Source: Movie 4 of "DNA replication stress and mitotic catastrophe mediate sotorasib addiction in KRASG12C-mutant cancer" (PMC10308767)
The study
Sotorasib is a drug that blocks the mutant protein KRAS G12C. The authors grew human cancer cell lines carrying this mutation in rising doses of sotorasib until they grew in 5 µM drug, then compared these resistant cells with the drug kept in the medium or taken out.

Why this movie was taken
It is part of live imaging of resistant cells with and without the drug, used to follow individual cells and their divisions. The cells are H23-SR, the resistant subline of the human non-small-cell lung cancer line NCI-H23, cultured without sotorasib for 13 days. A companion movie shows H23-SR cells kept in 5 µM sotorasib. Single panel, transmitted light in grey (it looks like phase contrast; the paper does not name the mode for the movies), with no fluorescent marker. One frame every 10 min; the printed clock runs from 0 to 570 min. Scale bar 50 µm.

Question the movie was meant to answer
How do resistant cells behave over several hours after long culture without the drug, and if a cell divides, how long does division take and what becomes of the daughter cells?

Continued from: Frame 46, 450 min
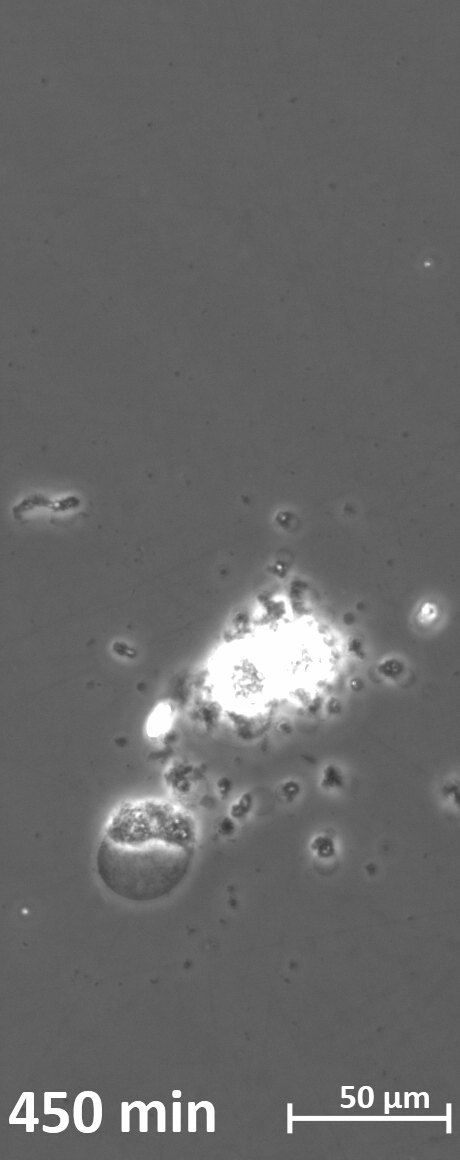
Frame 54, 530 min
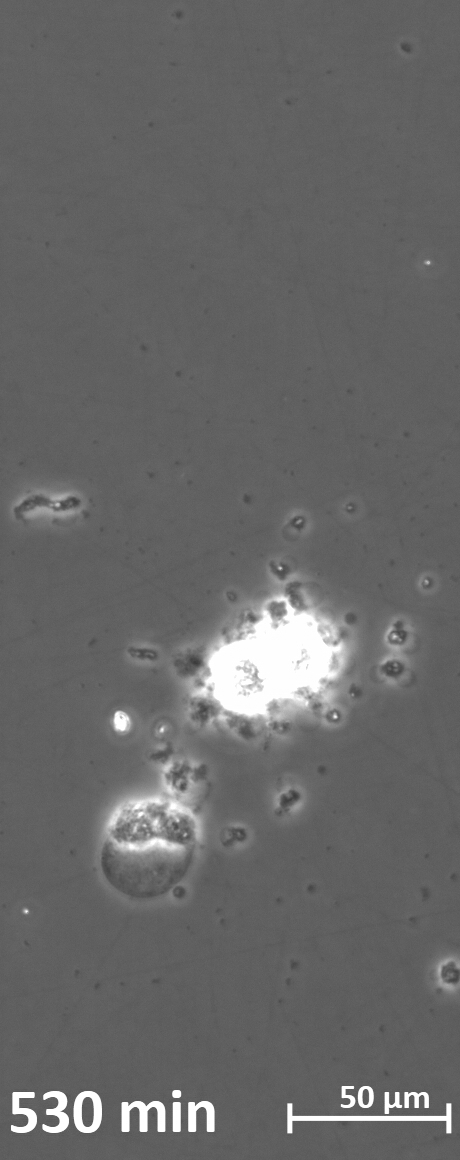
The dying cell has largely stopped reshaping itself and now persists as an inert corpse. Its phase-bright core stays in place at roughly 40 by 30 µm, and the larger clumps on its margin keep almost the same positions throughout. The active contraction that probably drove the earlier fragmentation has therefore faded, perhaps because ATP is exhausted or the cortex is dismantled. Loose fragments between the core and the process-tip lobe change from frame to frame and thin out, as expected of freely drifting debris.

The two granular patches in the core neither separate nor change much, and no furrow forms, so they give no evidence of ongoing division. The core's persistent brightness suggests condensed, protein-rich contents that have not yet leaked out, unlike the drained process-tip lobe, which still shows its clear dome and granular cap. The bright rod nearby tumbles and drifts, looking shorter when it turns end-on, so it was never attached.

This cell leaves no visible viable daughter; one cell cannot show how common this fate is off drug.

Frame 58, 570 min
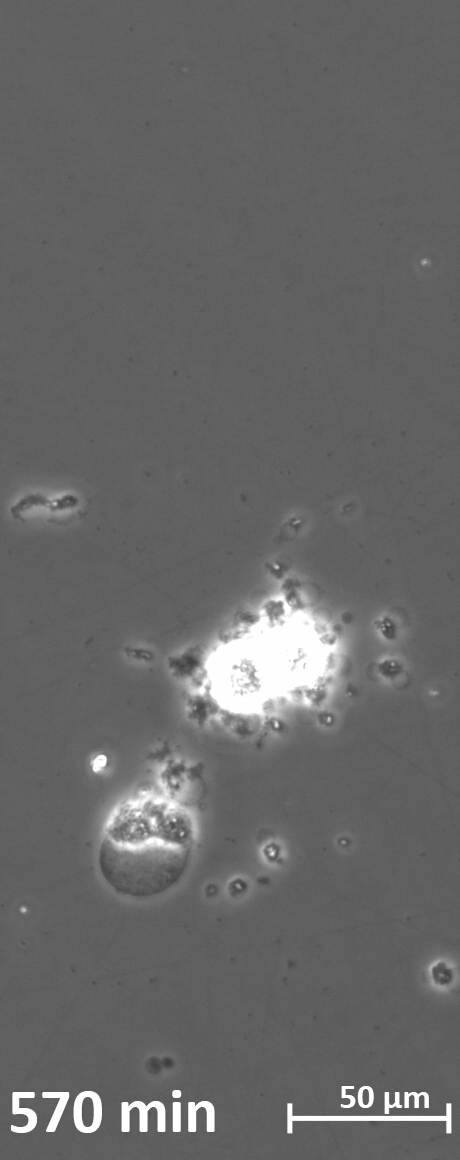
The dead cell stays essentially unchanged to the end, with no sign of recovery, re-spreading or renewed division. Its phase-bright core and attached clumps hold their shape and place, and the two granular patches neither separate nor resolve into chromosomes. The process-tip remnant keeps its 29 µm dome, as expected if its leaky membrane no longer supports an osmotic gradient. Only loose fragments drift, and no neighbour returns to engulf the corpse.

The movie gives no completed division: the cell contracts by 90 min, clefts at 200 min without stable separation of the main mass, then breaks down in pieces. The companion movie sharpens this. There, two H23-SR cells kept on drug stay round for about 100 and 130 min, then split once into two daughters that flatten within 10-20 min. This cell's 110 min of rounding is therefore not unusual; what differs is the uneven, unfinished splitting and the death of every product. Death after an abnormal mitosis fits best, although mitosis remains unproven without visible chromosomes. Linking it to drug withdrawal or excess ERK signalling needs many more cells in both conditions, and molecular markers.

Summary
H23-SR cells are driven by mutant KRAS signalling and have adapted to sotorasib, which is absent here. At 0 min the cell is a flat interphase cell stretched between its neighbours and a roughly 200 µm process. At 30-50 min its nuclear region shows two rounded compartments, so it may be binucleate or have a lobed nucleus. It shifts its body away from the neighbours and makes only a brief side lamella. By 90 min the neighbour-side link has gone and the cell has contracted into a thick, rounded body, probably through adhesion loss and RhoA-driven cortical tension. It becomes nearly spherical by 140 min, then reels itself along its anchored process, covering about 45 µm between 160 and 170 min. At 200 min it clefts into three unequal lobes, but by 210 min the deepest cleft has reopened. Two lobes of the main mass keep a shallow waist that never narrows and fills in by 290 min. The process-tip lobe separates by 280 min, swells and probably leaks by 370 min. The main body sheds fragments from about 400-410 min, most visibly from 420 min, and then stays inert to 570 min. Death after an abnormal mitosis fits best; the main body's fragmentation looks apoptotic and the process-tip lobe's swelling necrotic.

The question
The movie answers this partly. The behaviour of this one cell is clear: it is attached and active at 0 min, contracted at 90 min, in pieces by 370 min and an unrecovered corpse at 570 min. A completed division, and so a full division time, is not seen. Rounding to first clefting takes about 110 min (90 to 200 min). In the companion movie, two H23-SR cells on drug stay round for about 100 and 130 min and then give two daughters each, which flatten within 10-20 min. So the rounded period here is ordinary, which supports a mitosis, while the splitting and its products are not. No chromosomes or metaphase plate are visible, so this remains an inference. If the separated process-tip lobe is counted as a daughter, division was unequal and neither product survived; it may instead be an anucleate fragment. One cell cannot show how often this happens, or that drug withdrawal caused it.

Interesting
First, the main cleft opens at 200 min and reopens at 210 min, in a cell that may have had two nuclei. This could mean a multipolar spindle, furrow failure or pre-death blebbing. Binucleate cancer cells readily enter mitosis, and tetraploid cells can divide multipolarly (PMC3208627). The shape change is clear, its cause uncertain. Imaging H2B, tubulin and anillin reporters from interphase on, with γH2AX staining afterwards, would separate these and count the nuclei.

Second, the long process thins to beads on a barely visible thread by 140 min, yet is a continuous shaft again at 160 min, just before it pulls the rounded body toward its tip. Persistent tip adhesions and actomyosin shortening are probable. Oncogenic Ras is known to raise contractility and snap the retraction fibres of mitotic cells (PMC7614879), so the sudden loss of the other shaft at 90 min would fit. Paxillin and LifeAct imaging, laser cutting of the shaft and acute myosin inhibition would test this.

Third, the pieces fail differently: the process-tip lobe forms a clear dome by 340 min, while the main core stays phase-bright to 570 min. I am fairly sure their membranes fail separately, less sure of the death pathways. Live caspase-3/7 and propidium iodide reporters, with and without caspase inhibition, would show the order. Removing a MEK inhibitor from addicted KRAS G12C lung cancer cells kills them through excess ERK signalling (PMC9684561), so adding an ERK reporter and partial MEK inhibition would test whether the same contributes here.

